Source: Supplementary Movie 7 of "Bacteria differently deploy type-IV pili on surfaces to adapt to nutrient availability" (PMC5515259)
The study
The authors track single Pseudomonas aeruginosa bacteria on glass surfaces under different nutrient conditions, sort their type-IV-pili-driven behaviour into four classes (Ia, Ib, IIa, IIb), and image FimX, a protein required for pilus assembly, inside the cells.

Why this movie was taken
It is the FimX example for one class, type Ia, defined by attachment at one pole and an average body tilt of more than 10° from the surface. FimX is fused to a red fluorescent protein, probably in the ΔfimX pDimer2-FimX strain. Top: brightfield (grey) overlaid with FimX fluorescence (red), taken on a spinning-disk confocal; the yellow line is the tracked path, in other figures that of the leading pole. Bottom: FimX fluorescence intensity (blue) against time in seconds, axis 0 to about 330 s; 33 frames, so about 10 s apart. No scale bar is shown; the medium, and where in the cell intensity was measured, are not stated.

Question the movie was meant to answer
Where is FimX in a cell of this class, how does its signal behave over time, and how does this relate to what the cell does on the surface?

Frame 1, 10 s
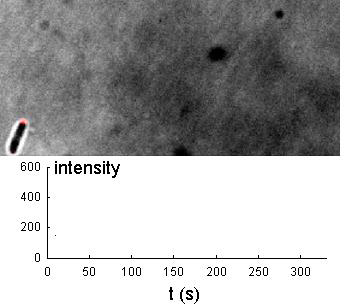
The system is a single rod-shaped Pseudomonas aeruginosa cell on glass, which can pull itself along with type IV pili. From other work, these filaments emerge at the poles: the ATPase PilB drives pilin assembly, the tip sticks to the surface, and PilT powers retraction that hauls the body forward. FimX binds cyclic di-GMP and interacts with PilB, promoting pilus assembly, so its position may mark the pole where pili are being built. In type Ia cells, one pole is attached and the body tilts off the glass on average. The movie asks whether FimX stays at one pole, whether its amount fluctuates, and whether either follows movement.

At the start, FimX is strongly polarised: the fusion concentrates in a cap at one pole, with at most a trace at the other. The cell has therefore already established an asymmetry, and the FimX-rich pole is probably the one set to assemble pili and lead, although pili cannot be seen and no path is drawn yet. The first intensity value, about 150, is low on the plotted scale and gives a baseline. The body projects as a full rod, but one brightfield view cannot reveal its tilt or which pole is attached.

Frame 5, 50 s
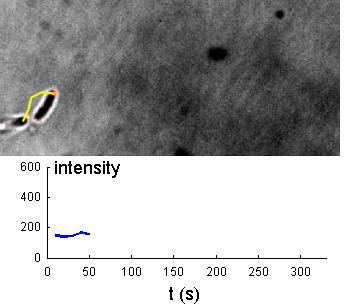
The tracked cell crawls with its FimX-rich pole in front, supporting the earlier guess that this pole leads. The pole travels about 1.5 body lengths in 40 s, first roughly along the cell's long axis. After 30 s it veers aside and the rest of the body shifts with it, oblique to its own axis. Pili anchored off to one side and retracting would probably pull it this way, with the rear only loosely held. A push from a neighbour is a real alternative, because a second cell reaches the flank opposite the shift just before it.

The polar FimX signal hardly changes, staying near 140 to 165, so movement and turning proceed without a large build-up. A faint rear signal at 40 s is too brief to call relocation.

The second cell comes up behind the rear pole by 20 s, rears beside the flank at 30 s and is back behind that pole by 40-50 s, its own FimX at the end nearest the tracked cell. From 30 s its far end is a bright blur, so it is probably lifted well off the glass, whereas the tracked cell looks nearly flat.

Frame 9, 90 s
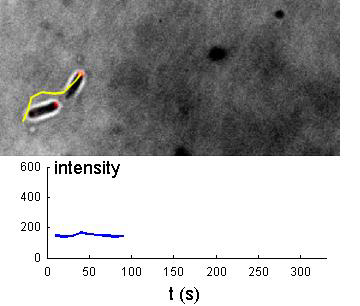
The tracked cell now appears to hold the glass mainly by its FimX-rich leading pole, while its rear lifts. By 80-90 s the rear has lost its bright halo and faded, and the body projects shorter, as expected if it tilts, which fits type Ia and places FimX at the attached pole. The newcomer's front touches or nearly touches this rear at 60-70 s, just before the clearest lift, so a nudge may have contributed; weak rear adhesion could suffice.

The cell advances about one body length, first obliquely, then nearly along its axis after 70 s, probably because its pili now pull straight ahead. Polar FimX stays near 150, so this travel needs no surge. The faint rear FimX noted at 40 s is also visible at 60 s, so it may be a real minor pool; its later loss could reflect defocus.

The newcomer settles flat by 60 s and follows, its own FimX-rich pole in front, swinging aside by 90 s as a gap opens.

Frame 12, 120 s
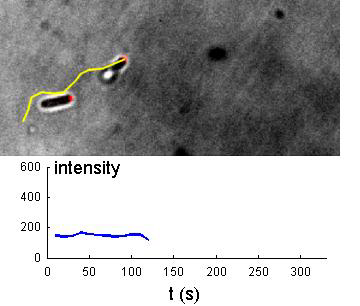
The tracked cell now rears up on its FimX-rich leading pole, the clearest type Ia posture so far. At 110 s its body still projects as a nearly full rod, but by 120 s only the front half is sharp and the rear has become a bright, ringed blur, as expected of an end well above the glass. The follower trails with a clear gap, so contact is not needed for this lift; a rear that has lost adhesion, possibly helped by fluid drag or a flagellum, is more likely.

The cell also speeds up, with its longest step between 110 and 120 s, over half a body length. Less rear drag would let retracting pili haul it faster, although the order of lift and step is unresolved.

FimX stays at the front but dips from about 155 to 120, so faster travel brings no build-up. The dip may be real or reflect tilt-related defocus.

The follower creeps forward nearly flat, FimX-rich pole ahead.

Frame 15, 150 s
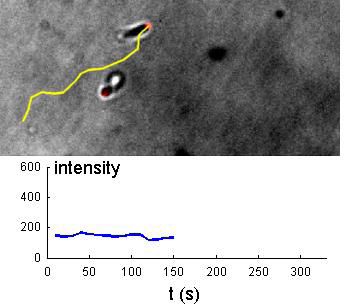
The tracked cell stands almost upright on its FimX-rich pole, then lowers its body while continuing to advance. At 130 s it projects end-on as a ring with FimX at the edge; at 140 s its front is sharp again below a raised rear, and by 150 s it lies much flatter. The lift is therefore reversible, as expected of a body hinged at one adhesive pole. That pole covers about 1.3 body lengths, veering before the body realigns, so pili there probably still pull while the rear swings freely. The near-upright step is shorter than the preceding one, weakening the idea that lifting alone speeds travel.

FimX stays at this pole, holding near 120 then recovering only to about 135. The incomplete recovery in a flatter cell leaves real loss, bleaching or residual defocus possible.

The follower lifts its rear slightly at 130 s and settles. By 150 s its FimX-rich pole has moved about half a body length while its rear has swung up and ahead of that pole, so the cell has probably flipped over a front pole that was still travelling.

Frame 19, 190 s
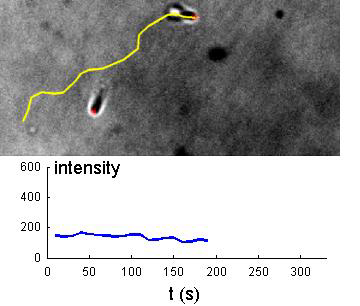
The tracked cell keeps hauling itself forward on its FimX-rich pole, covering about 1.5 body lengths with its rear off the glass. It rears almost upright again by 160 s during a long step, then lowers progressively but stays tilted and takes shorter steps, so lifting may accompany a strong pull but does not by itself set speed. The raised rear trails on one side until 180 s and lies on the other by 190 s, as expected of a body hinged at one pole.

FimX falls from about 135 to 110 as the cell rears, stays there at 170 s although the body is already lower, rises to about 125 at 180 s and slips back to about 115 at 190 s. A second dip on rearing suggests a tilt-related component, but the later changes do not simply follow posture, so bleaching, real loss or turnover remain possible. Travel still needs no surge.

The follower first shifts bodily, its FimX-rich pole moving nearly half a body length by 160 s. It lowers its rear by 170 s, then turns as the rear sweeps round much faster than that pole, and lifts again by 190 s. Its FimX pole keeps moving away from the tracked cell meanwhile, so the cell turns about a travelling pole without moving FimX to the other end.

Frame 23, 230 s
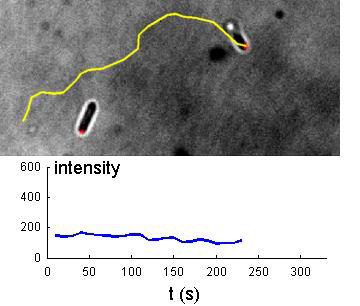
The tracked cell is still towing its raised body by the FimX-rich pole, which covers roughly 1.8 body lengths. Its body turns before its path does: by 200 s the raised rear has swung round so that the body points about 20 degrees away from the step just taken, and the pole then turns and travels nearly along this new axis to 220 s. A loose rear that swings freely may therefore help set the heading, with pili at the front then pulling along it. By 230 s the step has shortened, the pole veers again and the body projects longer, suggesting its rear has partly lowered.

FimX dips to about 100 from 200 to 220 s through long and short steps alike, then returns to about 115 as the body flattens and slows. Again there is no surge with travel; the partial recovery fits a tilt effect, though real turnover is possible.

The second cell lies flat by 200 s with weaker FimX at its other pole as well. While FimX is at both ends it slides sideways between 200 and 210 s without moving forward. Forward crawling, brighter FimX pole first, resumes by 220 s, and the rear signal is gone by 230 s while the cell is still flat, so defocus is an unlikely explanation. In twitching cells on agar, FimX likewise became bipolar during pauses and gathered again at the leading pole when movement resumed (PMC5595344). The two cells travel on diverging courses, arguing against shared flow as the main driver.

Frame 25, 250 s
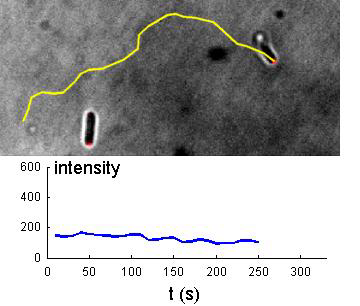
The tracked cell is still being hauled by its FimX-rich pole, which covers nearly one body length in 20 s. Its rear remains a defocused bright spot, so the body stays tilted and the partial lowering at 230 s goes no further. The pole travels obliquely to the body, as expected if pili pull from one side and the raised rear offers little resistance to being dragged along.

The cell speeds up after the short step ending at 230 s, yet FimX holds near 115 to 240 s and then slips to about 105. Travel again comes without a surge, and because the tilt looks similar throughout, this small change cannot be firmly assigned to posture.

The second cell steers differently: lying flat, it swings its FimX-rich front sideways while its rear barely shifts, then crawls along its new axis by 250 s. Its rear probably adheres enough to act as the pivot. Both cells keep FimX at the leading pole, so polarity is shared although posture differs.

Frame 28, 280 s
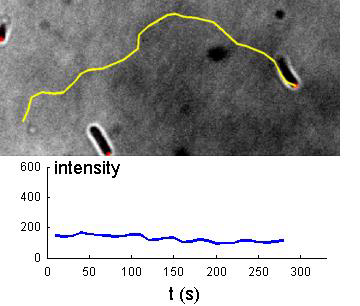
The tracked cell keeps towing itself by its FimX-rich pole, but now carries its body lower. By 260 s the defocused bright spot at its rear is gone and the body projects nearly full length; the rear lifts slightly at 270 s and drops again by 280 s. Its halo stays weak at the rear, so the body is probably still somewhat tilted. The pole covers about one body length, first nearly along the axis and then obliquely after 270 s, so pili there probably pull from a new side.

FimX stays near 105 when the body flattens at 260 s, then rises only to about 115. That delay weakens a purely tilt-based account of the dips; bleaching or slow turnover remain possible.

The second cell repeats its crawl, swing, crawl sequence: between 260 and 270 s its FimX-rich front swings over half a body length aside while its rear barely moves, consistent with rear adhesion. A third cell appears at the field edge with FimX at its visible pole, but its direction is unknown.

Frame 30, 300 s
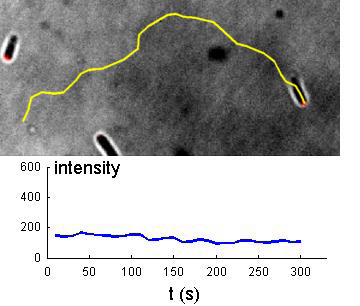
The tracked cell keeps hauling itself along by its FimX-rich pole, now straight ahead. After the oblique step ending at 280 s, the body comes into line behind the pole and follows it nearly along its axis, as expected if the pili now pull forward. The pole covers about 0.6 body length in two fairly even steps, slower than during much of the reared-up travel. The body projects almost full length, but its rear stays faint with a weak halo, so it probably still tilts slightly. FimX slips from about 115 to 108, then holds, so steady towing again needs no build-up.

The third cell's direction is now clear: it crawls with its FimX-rich pole in front, and no FimX shows at its rear. That rear is faint at 290 s and regains a halo by 300 s, so it probably lowers onto the glass. The second cell advances and turns slightly, but its front has left view, so its FimX can no longer be followed.

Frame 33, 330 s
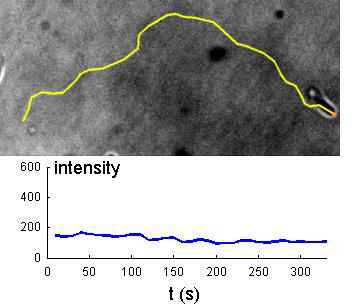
The tracked cell ends as it began, towed by its FimX-rich pole, but its rear lifts high again. At 310 s the body still projects nearly full length; by 320 s the rear has broadened and lost its halo, and by 330 s it is a bright, ringed blur well above the glass. Meanwhile the leading pole makes two short, veering steps, then a step of about half a body length as the rear rises further. That again pairs strong pulling with lifting, without showing which causes which.

FimX stays near 105-110 through this lift, with no dip, so tilt alone cannot explain the earlier drops. The overall decline of nearly 30% fell almost wholly between 110 and 200 s, with level signal before and after, so steady bleaching alone fits poorly; some lasting loss from the pole is possible. No surge or stable pole switch accompanied any advance, so persistent polarity, rather than changing FimX amount, best matches this cell's sustained direction.

The third cell leaves FimX-rich pole first, its rear lifting at 310 s; the second also crawls out of view.

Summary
A *P. aeruginosa* cell crawls by extending type IV pili, anchoring them to the surface and retracting them. FimX promotes their assembly, so a FimX-rich pole is a probable site of pilus activity, although the movie cannot show pili. The tracked cell keeps FimX concentrated at one pole throughout and moves with that pole in front, covering about 12 body lengths along its path and about nine net from 10 to 330 s. It starts nearly flat, lifts its rear by 80-90 s, rears clearly at 120 s and stands almost upright at 130 and 160 s. Its raised rear then swings round by 200 s, just before the path turns the same way; the body lies lower by 260-280 s and lifts again by 320-330 s. FimX intensity peaks near 165 at 40 s, steps down between 110 and 200 s and settles near 105-110. A second cell also crawls FimX-rich pole first for most of its time in view, turns through 140-190 s by swinging its rear about that pole while the pole itself travels, and stalls briefly with FimX at both ends around 200-210 s. A third cell leaves FimX-rich pole first.

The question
The movie answers this partly. FimX location is clear: it stays at the leading pole, which also appears to be the attached pole while the rear is lifted (120, 190 and 330 s). This agrees with cells twitching on agar, most of which carried FimX at the leading pole (PMC5595344). Its signal is weakly dynamic, ranging from about 100 to 165 and declining nearly 30%, with no surge before or during travel. Position therefore matches direction of motion, whereas amount shows no clear relation to step size; if anything, the three largest drops (120, 160 and 200 s) come with long steps, two of them on rearing, while other long steps and the 320-330 s lift bring none. The level signal before 110 s and after 200 s makes steady bleaching alone a poor explanation. One cell, unseen pili, 10-s sampling and an unstated measurement region prevent causal conclusions or comparison with other classes.

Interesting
1. The tracked cell repeatedly raises and lowers its rear while travelling (120-160, 260-280, 320-330 s), and its body axis turns about 10 s before its path at 200 s. Its front pole may act as a hinge, with lift and swing from pilus tension, a flagellum or drag. The posture changes are clear, their cause is not. Labelled pili, a flagellar mutant and controlled flow would separate these.

2. The second cell turns in two ways: by sweeping its lifted or partly lifted rear around a FimX-rich pole that keeps moving (140-190 s), and by swinging that pole about a nearly fixed rear while flat (230-240 and 260-270 s). Rear adhesion may set turning style. I am moderately confident for this cell; many tracks with tilt measurements and adhesion mutants would test it.

3. FimX appears at both poles of the second cell at 200-220 s; it makes no forward progress from 200 to 210 s, then resumes in the same direction and loses the rear signal by 230 s. Bipolar FimX during pauses is known from agar (PMC5595344), so this may be a brief pause or a failed polarity switch. Fainter rear FimX in the tracked cell (40 and 60 s) is less certain, because the second cell's bright pole lies next to it. Confidence is moderate for the second cell, low for the tracked one. Faster imaging, photobleaching recovery and a stable polar marker would test exchange.

